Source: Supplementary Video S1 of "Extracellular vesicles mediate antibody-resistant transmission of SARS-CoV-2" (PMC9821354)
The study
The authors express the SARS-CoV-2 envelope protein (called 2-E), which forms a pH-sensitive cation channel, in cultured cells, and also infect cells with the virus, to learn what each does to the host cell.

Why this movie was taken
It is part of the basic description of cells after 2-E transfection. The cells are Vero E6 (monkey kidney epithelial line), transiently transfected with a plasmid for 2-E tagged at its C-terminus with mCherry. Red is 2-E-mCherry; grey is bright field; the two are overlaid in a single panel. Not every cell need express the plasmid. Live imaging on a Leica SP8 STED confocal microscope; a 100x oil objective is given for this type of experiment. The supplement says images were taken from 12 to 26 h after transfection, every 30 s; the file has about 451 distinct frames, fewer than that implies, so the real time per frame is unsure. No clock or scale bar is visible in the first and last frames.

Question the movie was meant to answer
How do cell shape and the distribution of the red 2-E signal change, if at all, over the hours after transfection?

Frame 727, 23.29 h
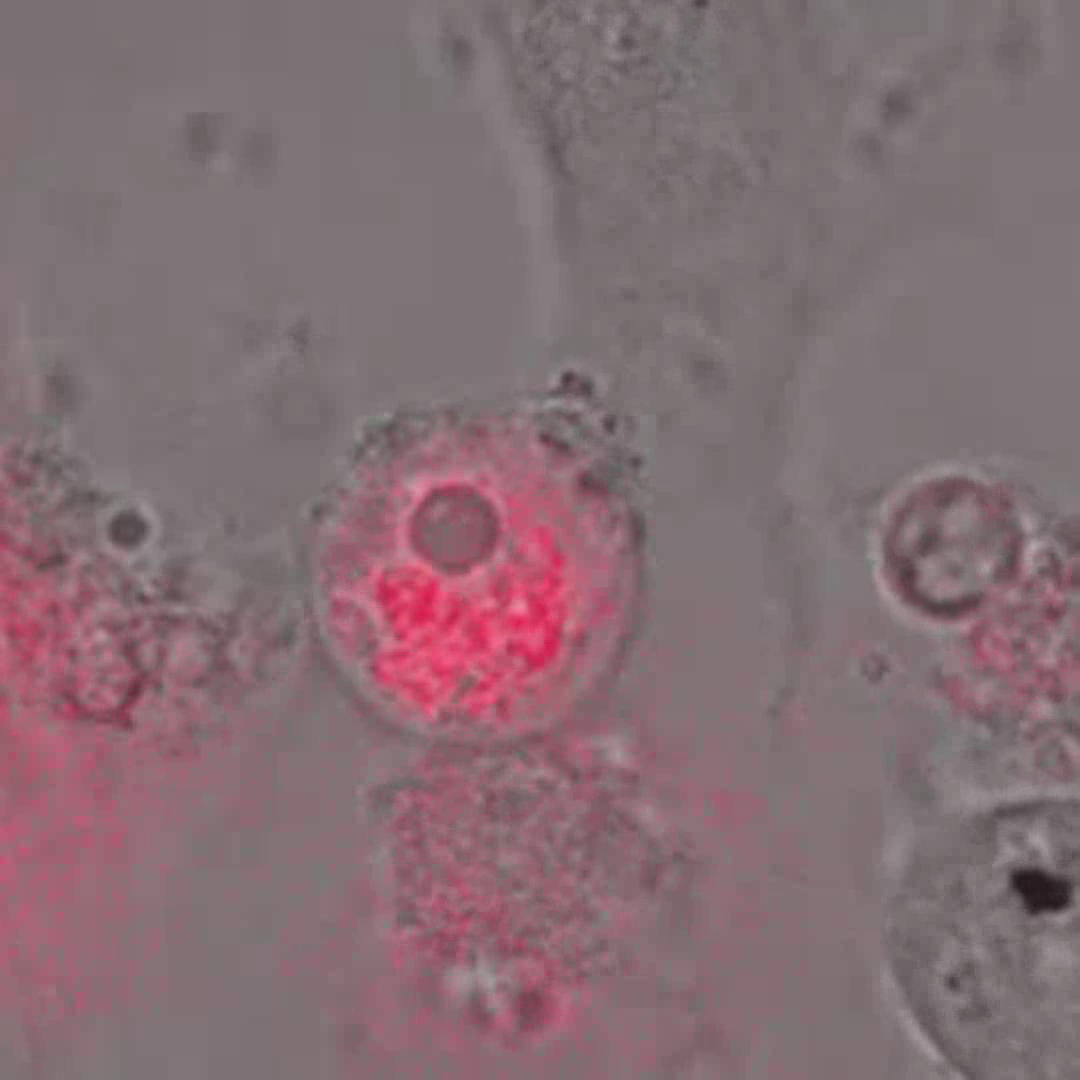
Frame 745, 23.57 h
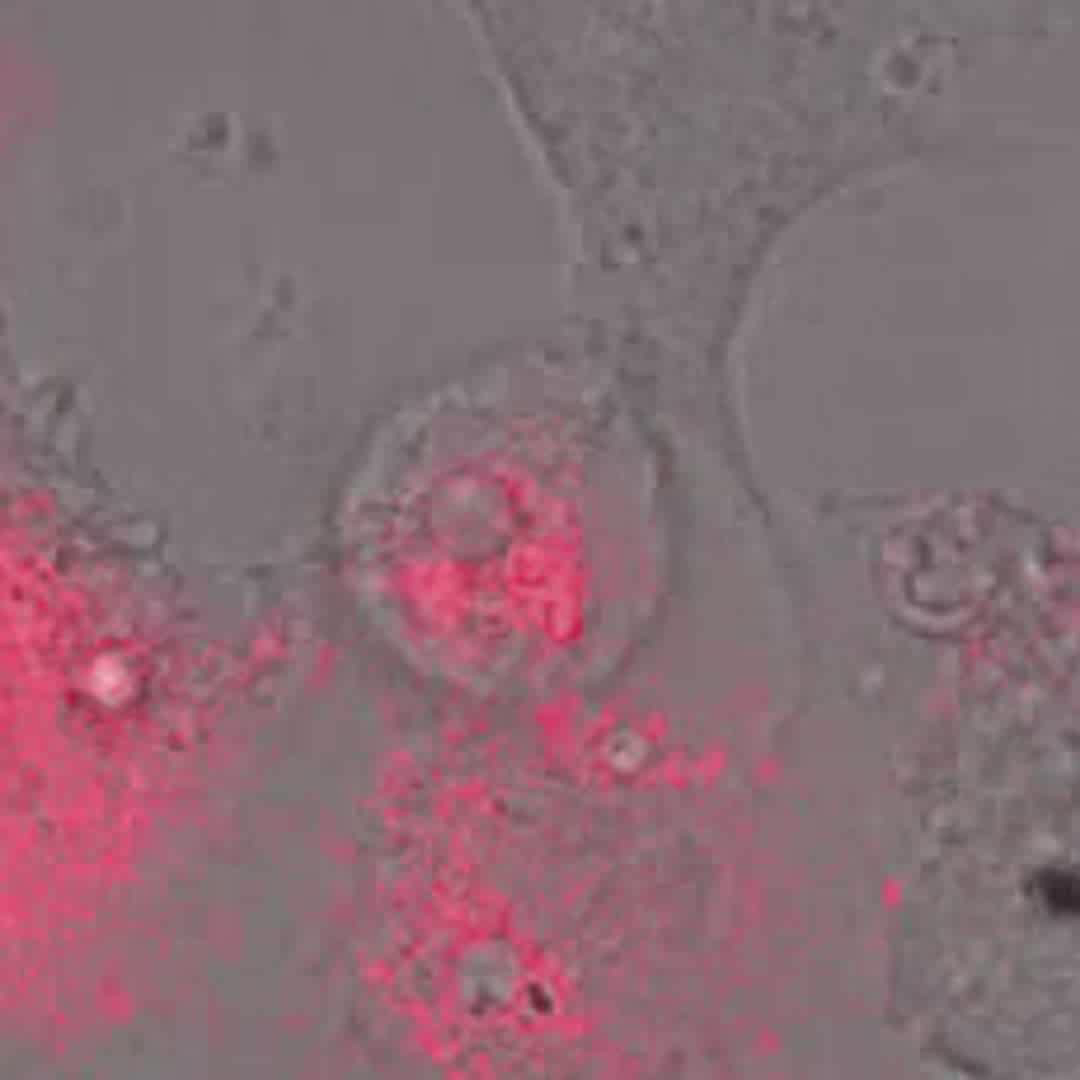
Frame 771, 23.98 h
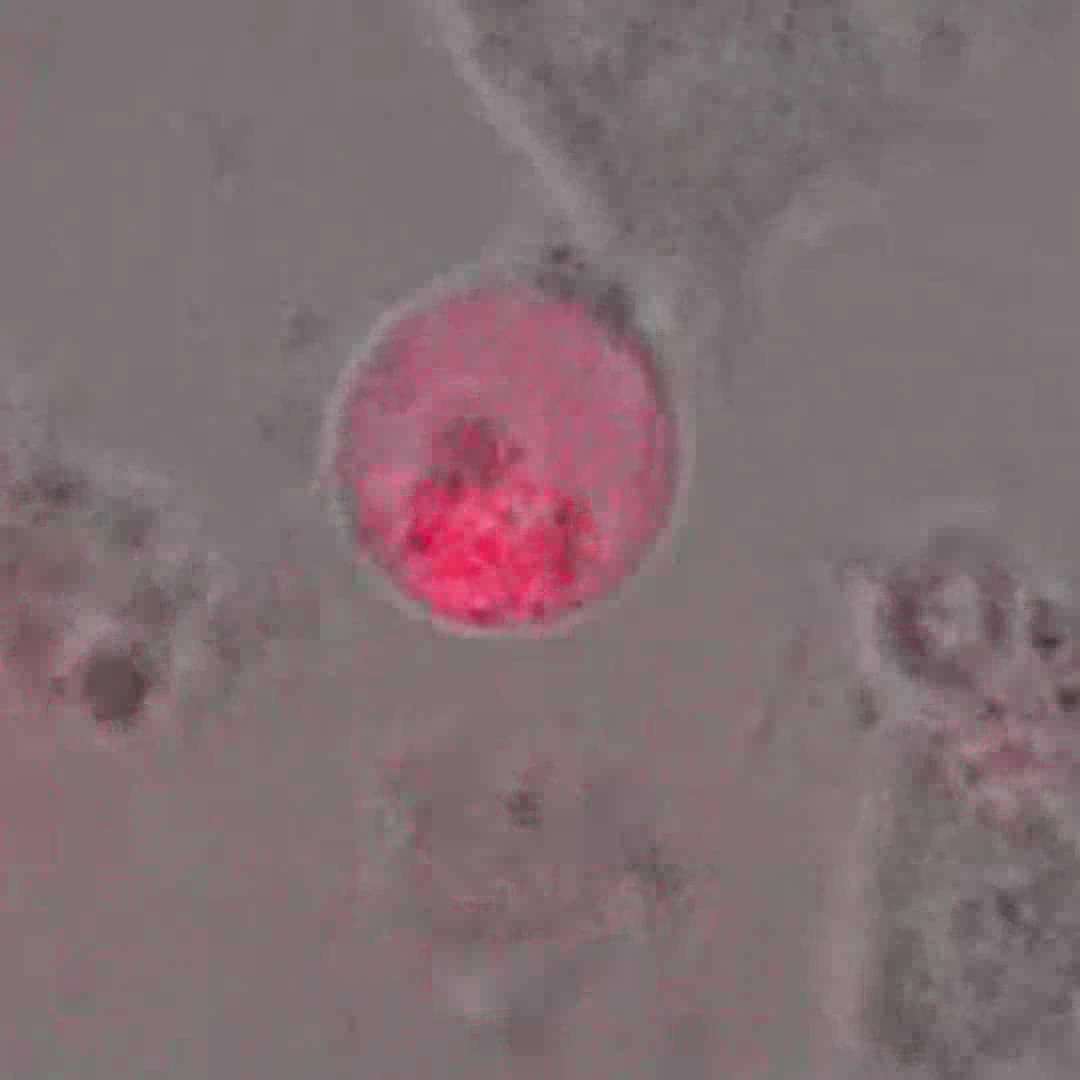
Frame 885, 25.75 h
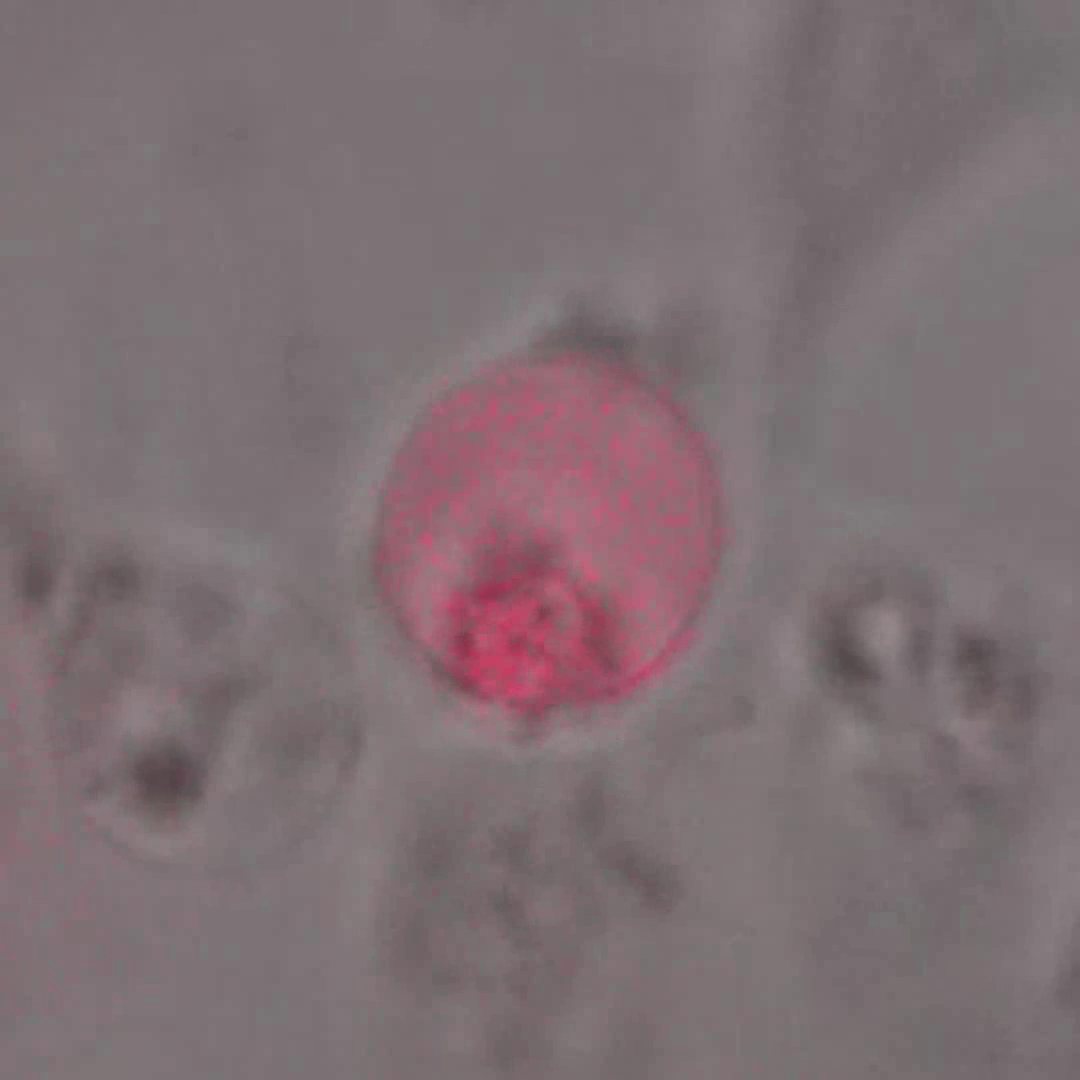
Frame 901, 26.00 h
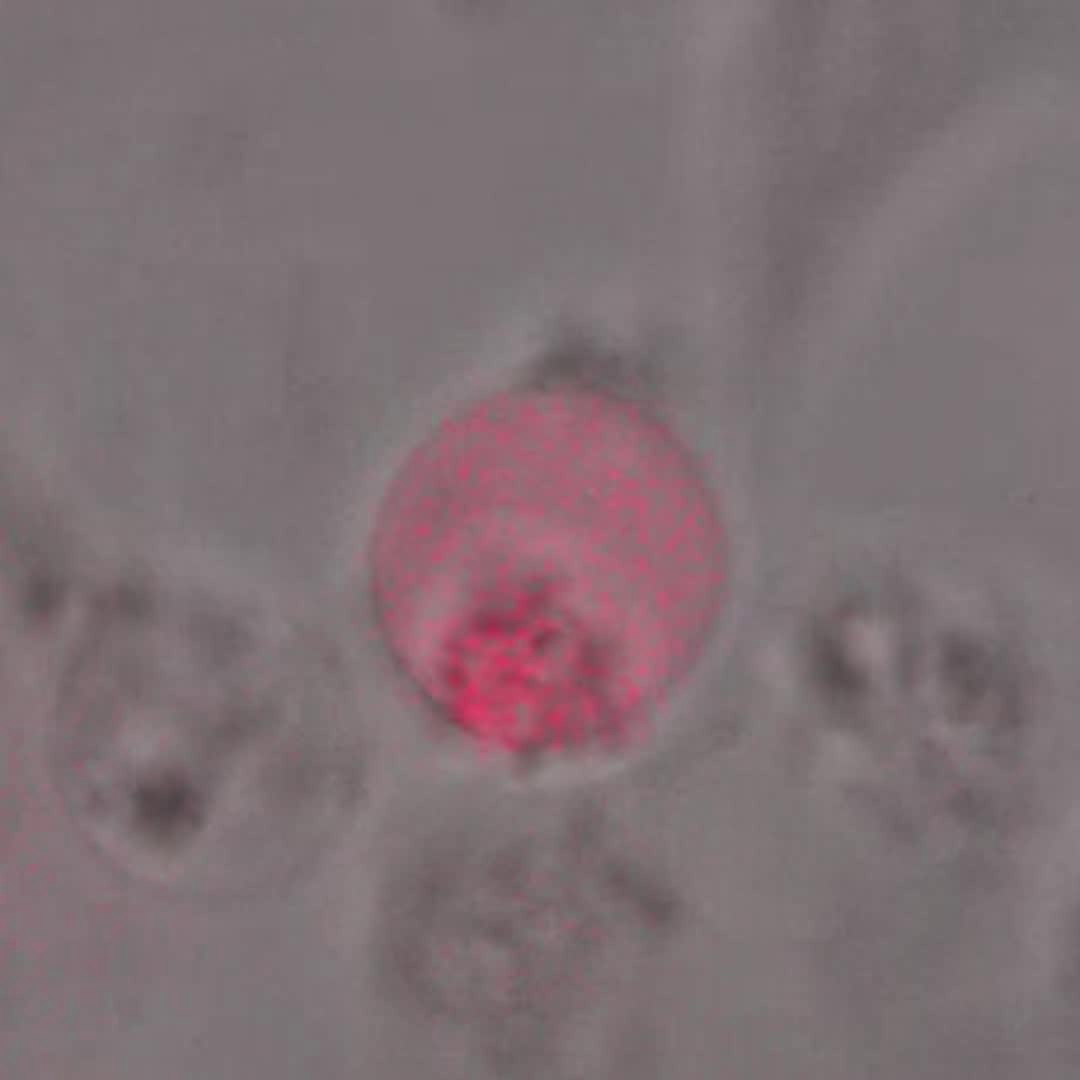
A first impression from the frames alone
A late step change: the rounded cell separates into a smooth, faintly filled balloon and a compact 2-E mass at one side. The frames show several changes between 23.57 and 24.40 h. At 23.29 h dense 2-E fills about half the profile and extends up around the inner body, and the border is rough. At 24.40 h, when the flat cells are in roughly similar focus, dense 2-E is confined to a cap touching one side. The rest is smooth and evenly labelled, the border is cleaner, and the inner body has turned from a crisp disc into a mottled one with an uneven edge. The notes explain the outer signal mainly by depth, but several features changing together and persisting through 24.79 h suggest a real transition. Inference: organelles may have collapsed to one pole after cytoskeletal or ion-gradient failure. Alternatively, the sphere rolled and brought a basal organelle mass into side view; its shift in the same interval makes rolling a serious rival.

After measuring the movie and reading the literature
Dying cell sorts into balloon and cap
In one dying monkey kidney cell making the coronavirus E protein, the bright inner material gathers to one side while the rest becomes a smooth pale balloon; most of the change comes before the reported "step", a smaller jump coincides with refocusing, and the paper's own supplement already shows the end state.

Two tests limit what can be said. A rigid three-dimensional rotation cannot be fitted from one focal plane. A blind search for the ringed lumen did not follow it through the start of the window: 1 of 15 hits at 685-743, then 15 of 15 at 775-833. Rolling is therefore less firmly excluded than a narrow search had suggested. The same check showed that the change is not purely gradual: break-point fits prefer a step at frames 744-756.

What is seen, in one of one cell, is a real end state: a smooth, weakly labelled balloon with dense 2-E packed against one side. It is not mainly a late step. The dense share of the profile falls from 0.57 to 0.36 before the claimed window and then to 0.20 by 797. Its offset from the centre goes from 0.08 to 0.31 to 0.48 radii. Between 18% and 41% of the change in four measures lies inside the window, and the balloon side is already smooth at 743. The residual step, about 0.09 in dense share and 0.12 radii in offset, falls on the refocus at 745. The mottling of the inner body falls across the next refocus, at 769-773. Biology and focus cannot be separated there.

Depth alone does not explain the cap. Early in the rounded phase the dense signal fills the cell in both higher and lower focus; later it is a cap in both. The planes are not matched exactly. The cell also moves about 150 pixels as a neighbour retracts, which keeps a roll in play at about 20%.

The best description is swelling of a dying cell in which fluid cytoplasm expands while membrane-rich contents stay together. Mechanism is untested: nothing here reports ions, actin, mitochondria or membrane leakage. Nominal hours are unreliable, because a figure panel stamped 20:26 matches frames labelled about 18 h.

Neither of two other movies repeats the full sequence in a red cell. But the paper has the result. Its text describes ballooning at about 24 h. Supplementary Fig. S2a shows this very cell, arrowed, and other Vero E6 cells with contents at one side. Fig. S3 shows ballooned A549 and HeLa cells, one A549 cell with nucleus and dense 2-E at one side, and no ballooning in mock cells. The group's earlier paper describes the balloon-like death, and gradual swelling before rupture is known in pyroptotic macrophages. What remains is a measured time course in a single cell, with an unresolved late jump.

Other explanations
1. A real rapid step on top of the slow trend: about 35%. For: best break 744-756, step about 0.09 in dense fraction and 0.12 radii in offset. Against: coincides with refocus at 745; not the main part of the change.

2. Rolling as the main cause: about 20% (raised from 10%). For: about 150 px translation; blind ring tracking did not confirm one landmark through the window. Against: translation and one-sidedness both start earlier; by eye a left lump and right ring beside the inner body can be followed from 745 through 833; the narrow-window tracker shows only about 10 degrees of slow in-plane turn, but is biased. The rigid 3D fit the first reader asked for cannot be run from a single plane.

3. Focus alone for the whole segregation: about 5%. Focus contributing to the jump and the mottling of the inner body: about 65%.

4. Missing time at abrupt joins (613, 745, 771): possible. Fig. S2a stamps disagree with nominal time. Cell position is fairly continuous across 743-747, which argues against a long gap there.

5. Bleaching or scaling: under 5%. Cap p99 stays at about 140-159 to 833 outside single refocus frames.

These are not exclusive, so they need not sum to 100%.

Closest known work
Nearest: PMC9821354 (source, opened). Same cell and end state pictured and called ballooned and pyroptotic. Left as new: only the measured time course in one cell.
PMC8190750 (opened, passages): same group, earlier; 2-E-expressing Vero E6 cells swell "like blowing balloon" and rupture. No one-sided cap in the passages read; its figures were not viewed.
PMC6294780 (opened, passages): live pyroptosis in macrophages; 30-50% volume increase over about 13 min before rupture, organelle and nuclear changes. Different cell, trigger and pace; no one-sided cap in passages read.
PMC6797504 (opened by word search, no match): GSDME secondary necrosis.
PMC7870965 (search opening only): caspase-3/GSDME death with balloon-like bubbling.

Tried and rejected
A free circle tracker locked onto the dense mass and was dropped; by-eye anchors replaced it, so later fits depend on them. A first script ran out of memory. Narrow-window ring tracking looked like proof against rolling, but the blind version did not support it before 749, so that argument was withdrawn. A "no step" claim was dropped after the break-point fits. Rigid 3D rotation fitting was not possible from one plane. S4 and S5 were not opened (recipient cells). Searches in checks found nothing closer.

